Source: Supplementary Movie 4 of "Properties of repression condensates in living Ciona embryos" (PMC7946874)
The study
The authors electroporate fertilised eggs of the sea squirt Ciona intestinalis (type A, also called C. robusta) with plasmids encoding fluorescent fusion proteins, then film nuclei in the living embryos to study how transcriptional repressors are distributed and how they behave. Expression is driven in ectodermal cells by the Sox1/2/3 enhancer. Hes.a is a repressor that binds DNA through a bHLH domain and recruits the corepressor Groucho.

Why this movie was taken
It follows a Hes.a mutant with two substitutions (E22V, R28C) that eliminate DNA binding, for comparison with a matching movie of the wild-type protein. Green is the mutant Hes.a fused to mNeonGreen; magenta is histone H2B fused to mCherry, which marks chromatin. Single panel, maximum intensity confocal projection, covering a full mitosis. The printed clock is in minutes relative to metaphase (0), from -12 to 28; the paper gives about 6.6 s per frame. Scale bar 2 µm. Parts of neighbouring nuclei are also in view.

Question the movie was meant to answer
How is the mutant protein distributed in the nucleus, and does its distribution change through the cell cycle; if so, when and how fast relative to the chromatin?

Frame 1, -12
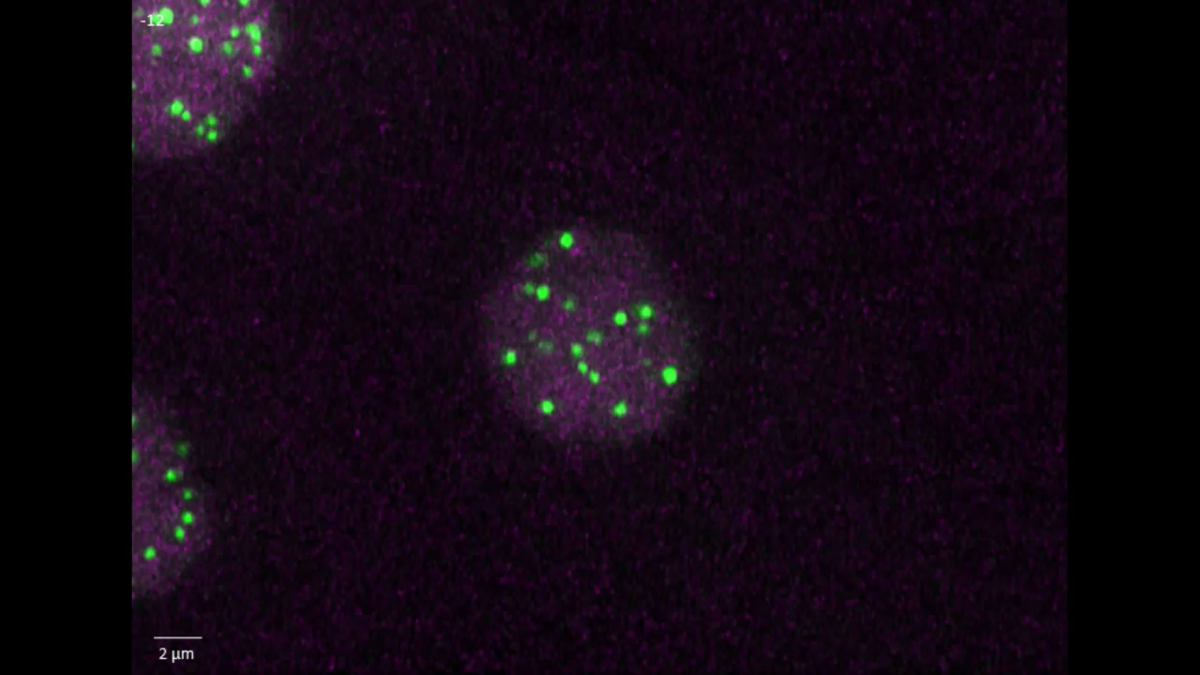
The nuclei belong to ectodermal cells of a Ciona embryo in which the Sox1/2/3 enhancer drives a crippled repressor. Hes.a normally grips its target sites through its bHLH domain and recruits Groucho, a corepressor that in other systems oligomerises and helps silence genes. The E22V/R28C mutant cannot bind DNA but should still be able to meet partner proteins, so the movie asks whether Hes.a needs DNA to assemble in the nucleus, and what mitosis does to any assemblies as chromosomes condense and the nuclear envelope opens.

Twelve minutes before metaphase, the central cell is still in interphase or just entering prophase: H2B fills a round nucleus about 9 µm across, almost evenly, with no distinct chromosomes. The mutant Hes.a has gathered into about twenty compact, roundish puncta, the largest around half a micron wide. They sit in a diffuse nuclear pool roughly five times brighter than the cytoplasm, which in projection carries more of the nuclear signal than the puncta do. Both neighbouring nuclei show the same pattern. DNA binding is therefore not required for puncta to exist, or for Hes.a to be concentrated in the nucleus, and protein–protein contacts, probably involving Groucho, could hold the puncta together. Roundness, and a dense phase beside a dilute one, would suit liquid-like condensates, but solid aggregates of overexpressed protein would look similar in one frame; whether they fuse, dissolve or re-form should help separate these.

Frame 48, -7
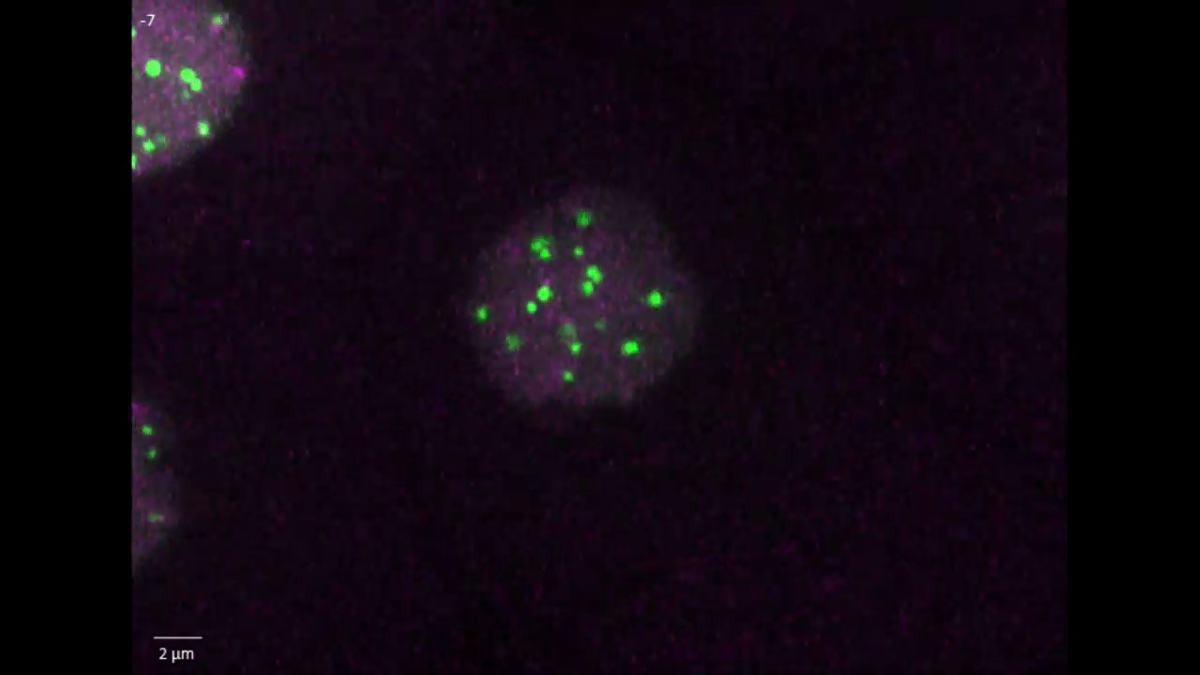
The nucleus is still intact and the mutant Hes.a assemblies persist through these five minutes, so mitotic entry has not yet dismantled them. H2B remains spread through a round nucleus with no resolvable chromosomes, and Hes.a stays in roughly 15 to 20 puncta inside its boundary. Individual puncta shift by up to a micron or so, yet several keep the same neighbours for a minute or more. Some of this is the whole nucleus drifting or turning; the rest probably reflects slow, constrained motion within crowded nucleoplasm and chromatin, possible even without DNA binding.

Close encounters do not yet demonstrate liquid fusion: one pair near the nuclear edge looks like a single large spot, then appears as two again, so they probably just overlapped in projection. Several puncta look fainter by −7, and slightly fewer are countable. That could be early release of Hes.a, but puncta leaving the imaged depth or bleaching would look the same, and no clear rise in diffuse nuclear signal accompanies it.

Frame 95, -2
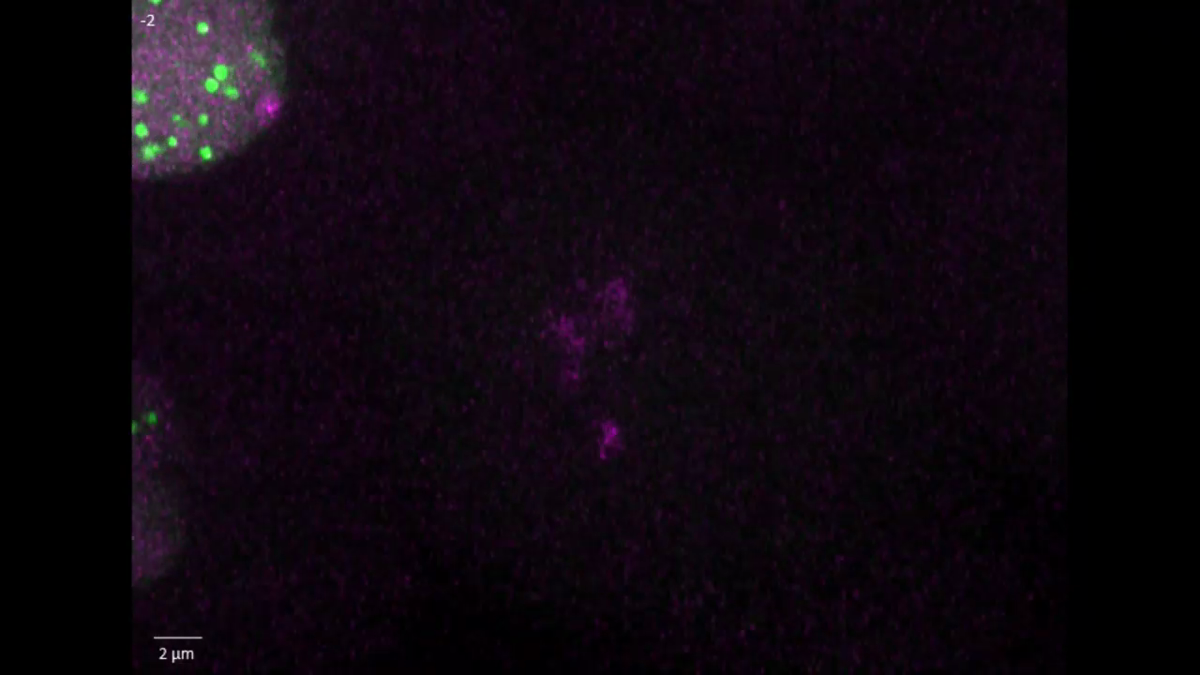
The central cell takes its mutant Hes.a assemblies apart in prophase, then releases the protein into the cytoplasm, most likely as the nuclear envelope opens. The loss starts slowly, to about a dozen puncta near −4, then accelerates: half a dozen remain less than a minute later, a few faint ones near −3, and one lingers among the condensing chromosomes to about −2.5. Between about −3 and −2.5 the surrounding cytoplasm gains roughly 40% in Hes.a signal while the diffuse nuclear pool falls to the cytoplasmic level; the adjacent interphase cell shows no such rise. That nucleus also keeps its puncta, which argues against bleaching. The other neighbour slides out of view.

Most puncta vanish before this release, while H2B still fills a rounded, shrinking nucleus; distinct chromosome clumps resolve only as the release completes. Dilution through an open envelope therefore cannot start the disassembly, though it may finish it. Mitotic kinases phosphorylating Hes.a or Groucho could weaken their contacts. Protein reaching the cytoplasm argues against wholesale degradation, although drift out of the imaged depth may remove some puncta. Such rapid loss favours reversible assemblies over inert aggregates, and none visibly stays on the chromosomes by −2. As the nucleus opens, one compact H2B clump separates from the chromosome mass.

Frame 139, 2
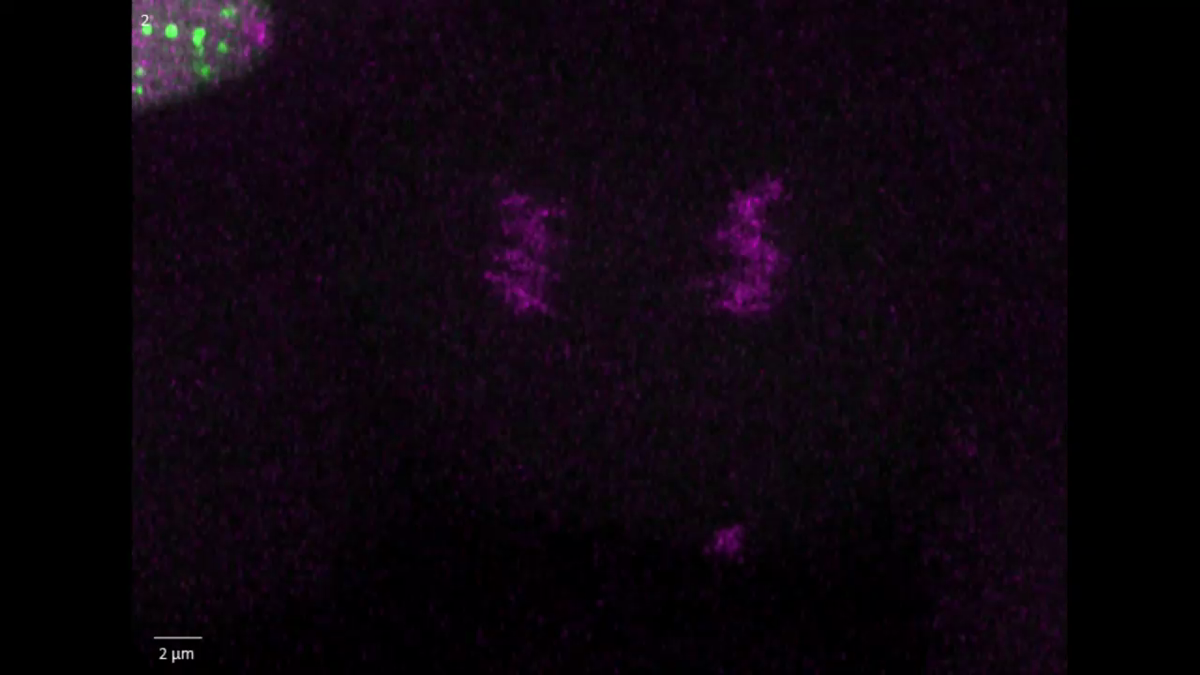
The central cell takes its chromosomes through metaphase and anaphase, and the mutant Hes.a stays dispersed in the cytoplasm throughout. The chromosomes gather into a plate around 0. After about 1 the sister sets separate abruptly, to about 8 µm apart within a minute, with strands trailing toward the midzone, and reach 9–10 µm by 2. Anaphase presumably follows cohesin cleavage, with kinetochore pulling and spindle elongation both possible contributors.

No Hes.a puncta or enrichment appear on either set. The cytoplasmic signal that rose at −3 holds at its raised level through 2, so much of the protein survives but does not assemble. Without DNA binding, mitotic absence from chromatin is expected; the lack of puncta is more telling, and points to persisting phosphorylation, dilution or both still opposing assembly. The neighbouring interphase nucleus keeps bright puncta.

The H2B clump that left the chromosome mass runs outward at about 0.2 µm per second for half a minute, then halts 10 µm or more from the chromosomes; it never joins the plate and does not split. It could be histone-coated electroporated plasmid or a chromosome fragment without a working kinetochore, probably moved by microtubules. A similar patch sits at the neighbour's nuclear edge.

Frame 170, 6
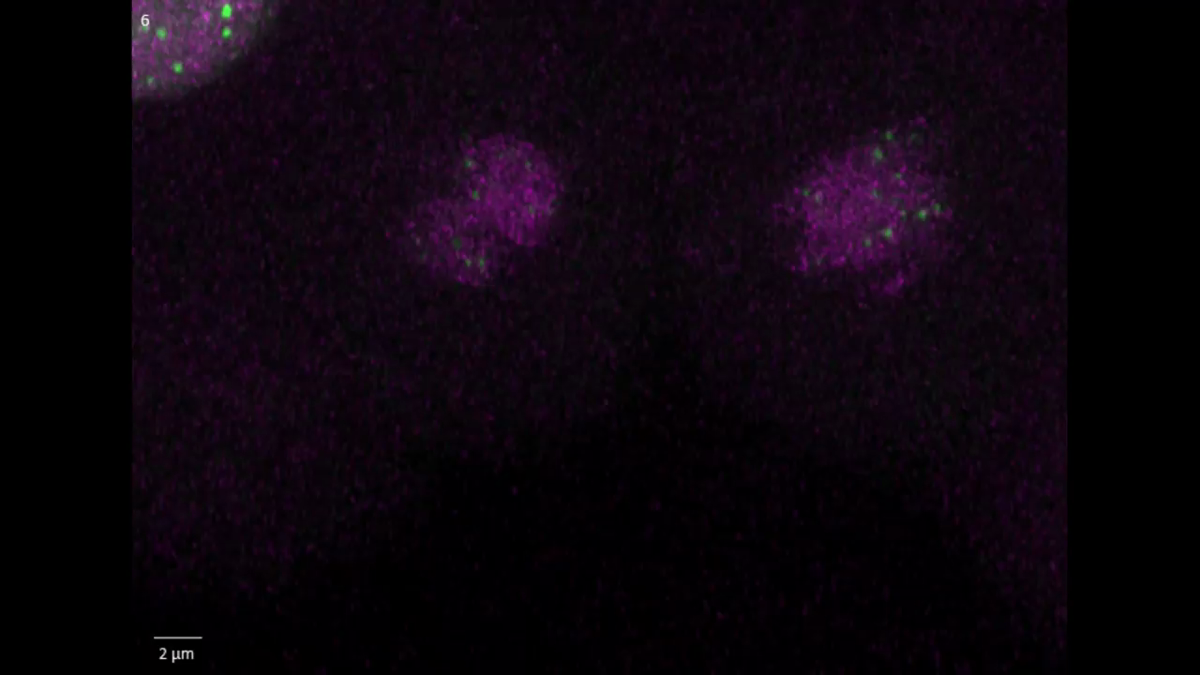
The cell completes telophase and its daughter nuclei rebuild mutant Hes.a assemblies. From 3 to 4 the anaphase masses swell and lose their strands as H2B decondenses, while an unlabelled cleft deepens between the daughters, consistent with cytokinesis. By 6 the nuclei are about 16 µm apart and one is clearly lobed, probably because separate chromosome groups acquired their own envelopes before merging, as in other rapidly dividing embryos.

Hes.a puncta reappear shortly after decondensation begins: barely detectable after 4, distinct in one daughter by 5, then roughly a dozen there and fewer in its sister by 6. Diffuse nuclear Hes.a climbs above the cytoplasmic level over the same two minutes, so assembly and refilling of the nucleus proceed together. The puncta are smaller and dimmer than the neighbour's, suggesting fresh assembly at many sites. Envelope closure and import could reconcentrate Hes.a as phosphatases reverse mitotic inhibition. Because mNeonGreen takes minutes to mature, much of this is probably the protein that waited in the cytoplasm through mitosis.

As the spindle finishes its work, the stray H2B clump turns back toward one daughter and may now be the patch at its nuclear edge. In cultured cells, transfected plasmid is taken into nuclei at this stage (PMC8776997), which would suit histone-coated plasmid.

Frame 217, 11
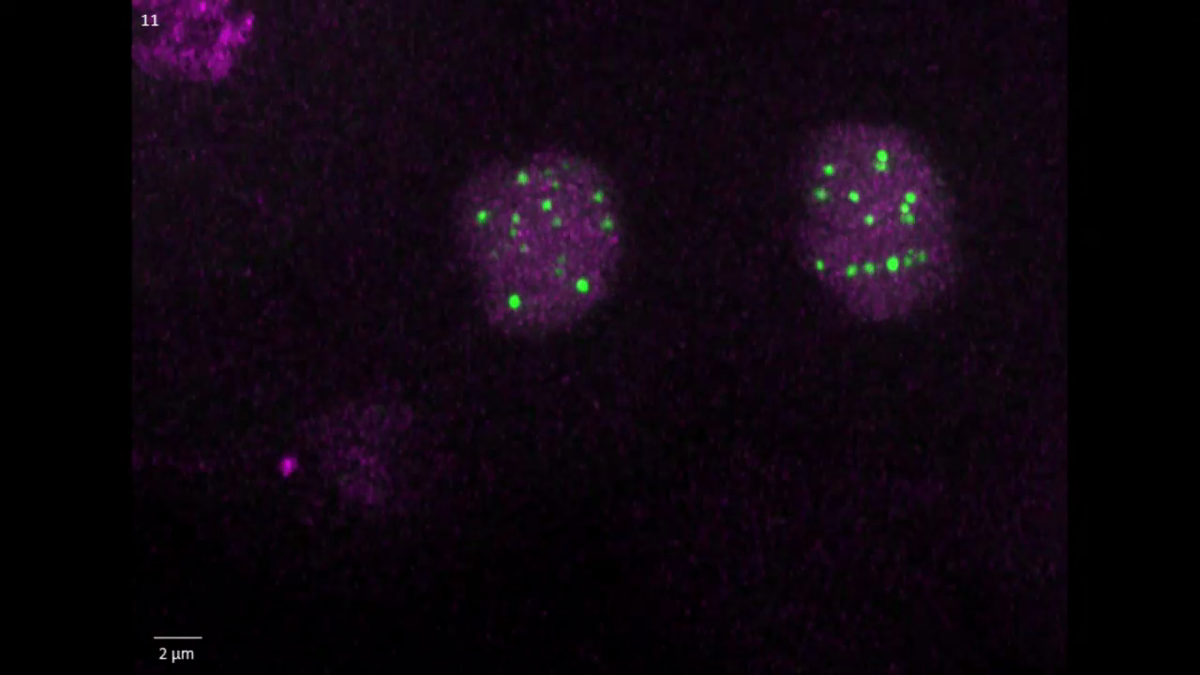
The daughter nuclei re-enter interphase and enlarge, and the mutant Hes.a assemblies mature within them. The lobed nucleus fills its notch and becomes rounded by about 9, supporting merging of separately enclosed chromosome groups. H2B spreads evenly through nuclei now 7–8 µm across. Each nucleus already has about 16 puncta by 7; after that the number changes little while puncta and the diffuse pool brighten, so growth by continued import dominates over new sites. Some assemblies also fuse. Near 11, two puncta in the inner daughter draw together and become one of about their summed brightness, which stays single. A second bright spot there probably grew the same way near 8, from a cluster of smaller ones. A pair in the outer daughter seems to merge near 10 but is double again at 11, so contact does not always fuse.

The neighbour repeats the mitotic sequence: its puncta fade from 6 and are nearly gone by 9 while a diffuse nuclear pool remains; around 10 that pool drops, its cytoplasm brightens by about 60%, and chromosomes resolve. Disassembly before release is thus seen in two cells, while the daughters gain assemblies, tying both changes to each cell's own cycle. A third cell shows compact H2B near 7 that swells into a rounded nucleus with a faint punctum by 9, probably leaving mitosis too. A stray H2B clump approaches it as well.

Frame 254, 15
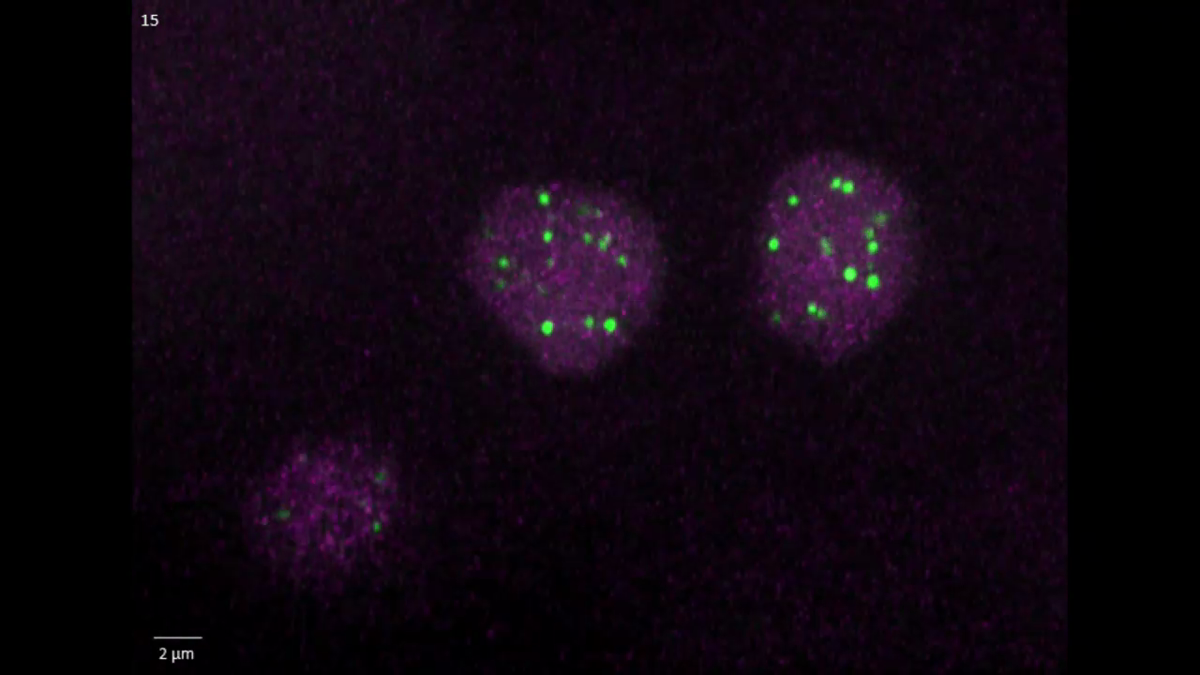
The daughters are now in a steady interphase: the nuclei keep growing, the fuller one from about 7.5 to 8.4 µm, probably by import, while mutant Hes.a holds at roughly 12 to 18 puncta per nucleus, so assembly has largely levelled off. The nuclei also draw closer, from about 14 to 11 µm apart, perhaps recentring in their cells after telophase, though tissue movement could do the same.

Some puncta coalesce and others do not. Just before 12, two puncta in the outer daughter close on each other over about 20 seconds and become one rounded, larger punctum with most of their summed brightness, which then stays single; the spot formed by a similar merger in the inner daughter also persists. Overlap in depth would not be expected to last so long, so this is good evidence for fusion and for a fluid interior. Yet another pair in the outer daughter stays about half a micron apart for the full four minutes, and two others blend near 13 but separate by 14. These may never touch in depth, or may be held apart by crowded chromatin or by tethers through partners. The row noted at 11 soon breaks up and regroups, so chance alignment now looks likelier than a fixed seam.

The mitotic neighbour keeps condensed chromosomes without puncta, and a Hes.a-brightened cytoplasm, until it drifts from view. The third nucleus, recently out of mitosis and only partly in the imaged depth, shows a few faint puncta.

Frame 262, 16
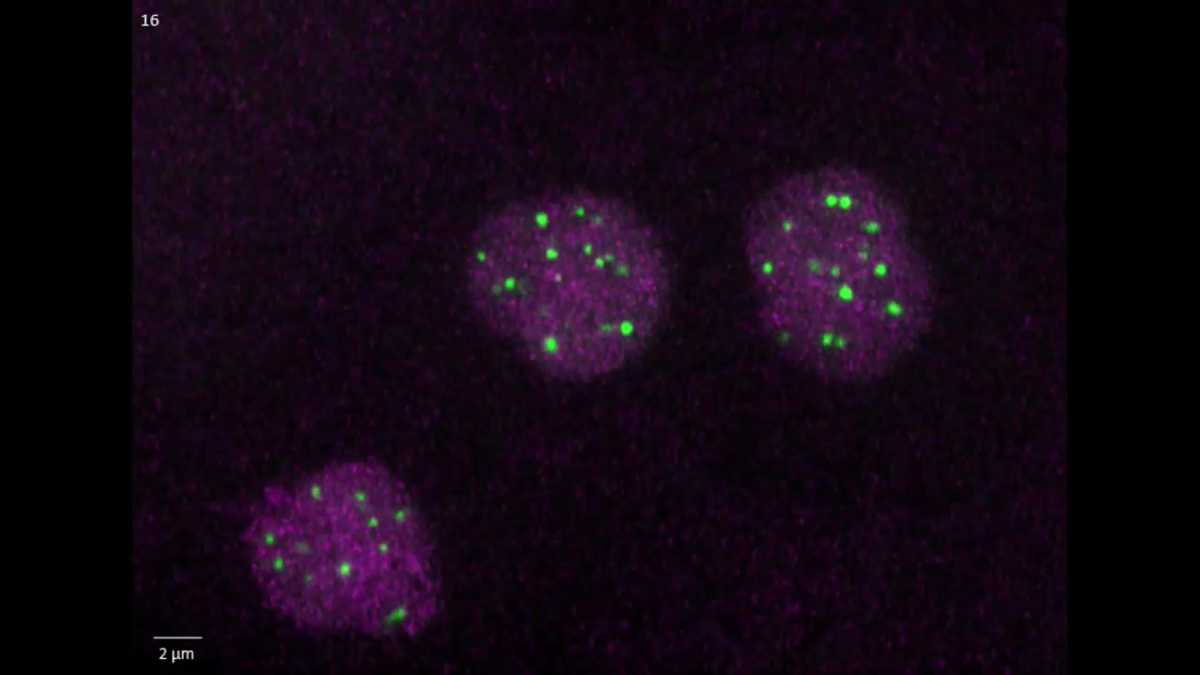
The two daughter nuclei stay in interphase, with mutant Hes.a steady at about 13 to 18 puncta in each, so the assembly plateau holds. The close pair in the outer daughter still sits roughly half a micron apart after a further minute. A second pair nearby briefly looks like one spot and is then double again; such short blending is probably overlap in projection, unlike the lasting mergers seen earlier. That nucleus also looks broader and slightly indented, more likely through turning or gentle deformation than through growth in so short a time.

The third nucleus goes from about four faint puncta to ten or so, but this is probably not a burst of assembly. Its H2B brightens and widens from about 6 to 8 µm at the same time, far faster than the daughters grew, so it is most likely moving further into the imaged depth. Some real Hes.a accumulation cannot be excluded, since this cell left mitosis only a few minutes after the central one. Small H2B protrusions and a briefly separate H2B speck at its edge could be the stray H2B clump that followed this nucleus earlier.

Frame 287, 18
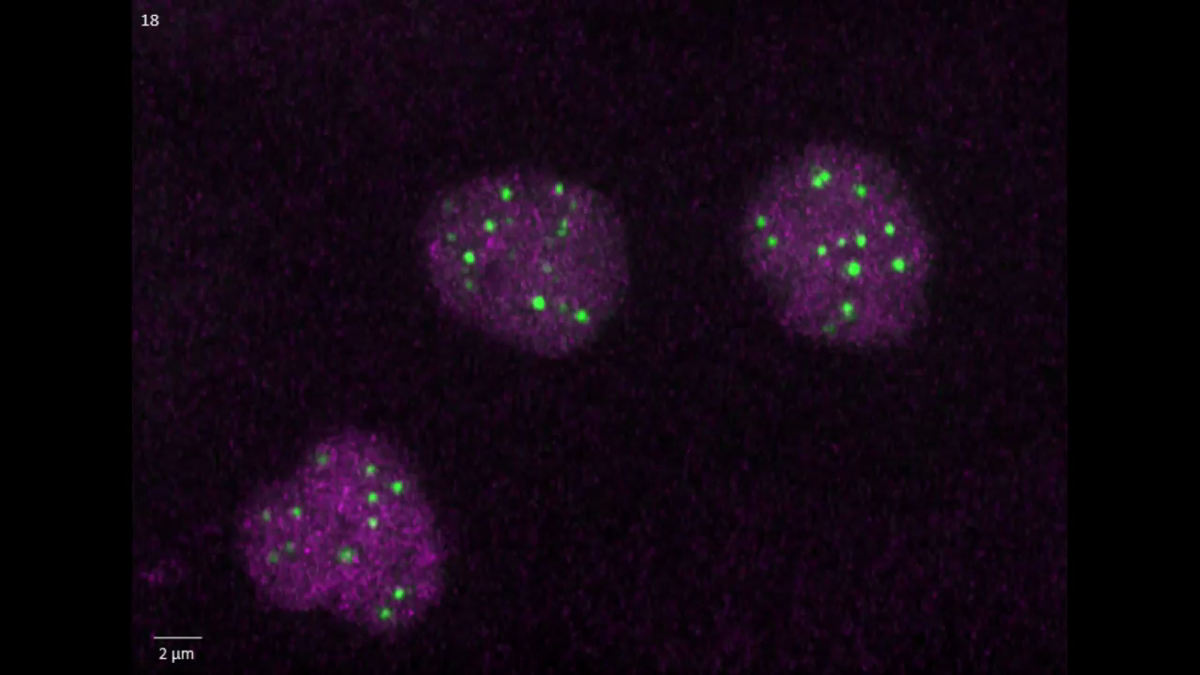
The daughters remain in interphase, with mutant Hes.a still in roughly 12 to 17 puncta per nucleus and H2B uncondensed, so neither shows signs of entering the next mitosis. The outer daughter's close pair swings between about 0.35 and 1 µm apart, blends into one spot only momentarily, and is still double at 18. Since other puncta in these nuclei did merge for good, this pair is probably separated in depth or held apart by chromatin or a flexible tether, rather than made of material unable to fuse; nuclear turning also alters projected distances. In the third nucleus, an elongated spot opens into two puncta about 1 µm apart, more likely neighbours separating than one assembly splitting.

That third nucleus holds about a dozen puncta and a width near 8 µm, supporting entry into the imaged depth over a burst of assembly. It becomes distinctly lobed, perhaps by turning or deforming under cell movement. Because it rounded up from compact chromatin only about ten minutes ago, incompletely merged chromosome groups are at least as likely.

The daughters also move apart again, from about 11 to 13 µm, so their earlier approach looks less like recentring and more like tissue or nuclear movement.

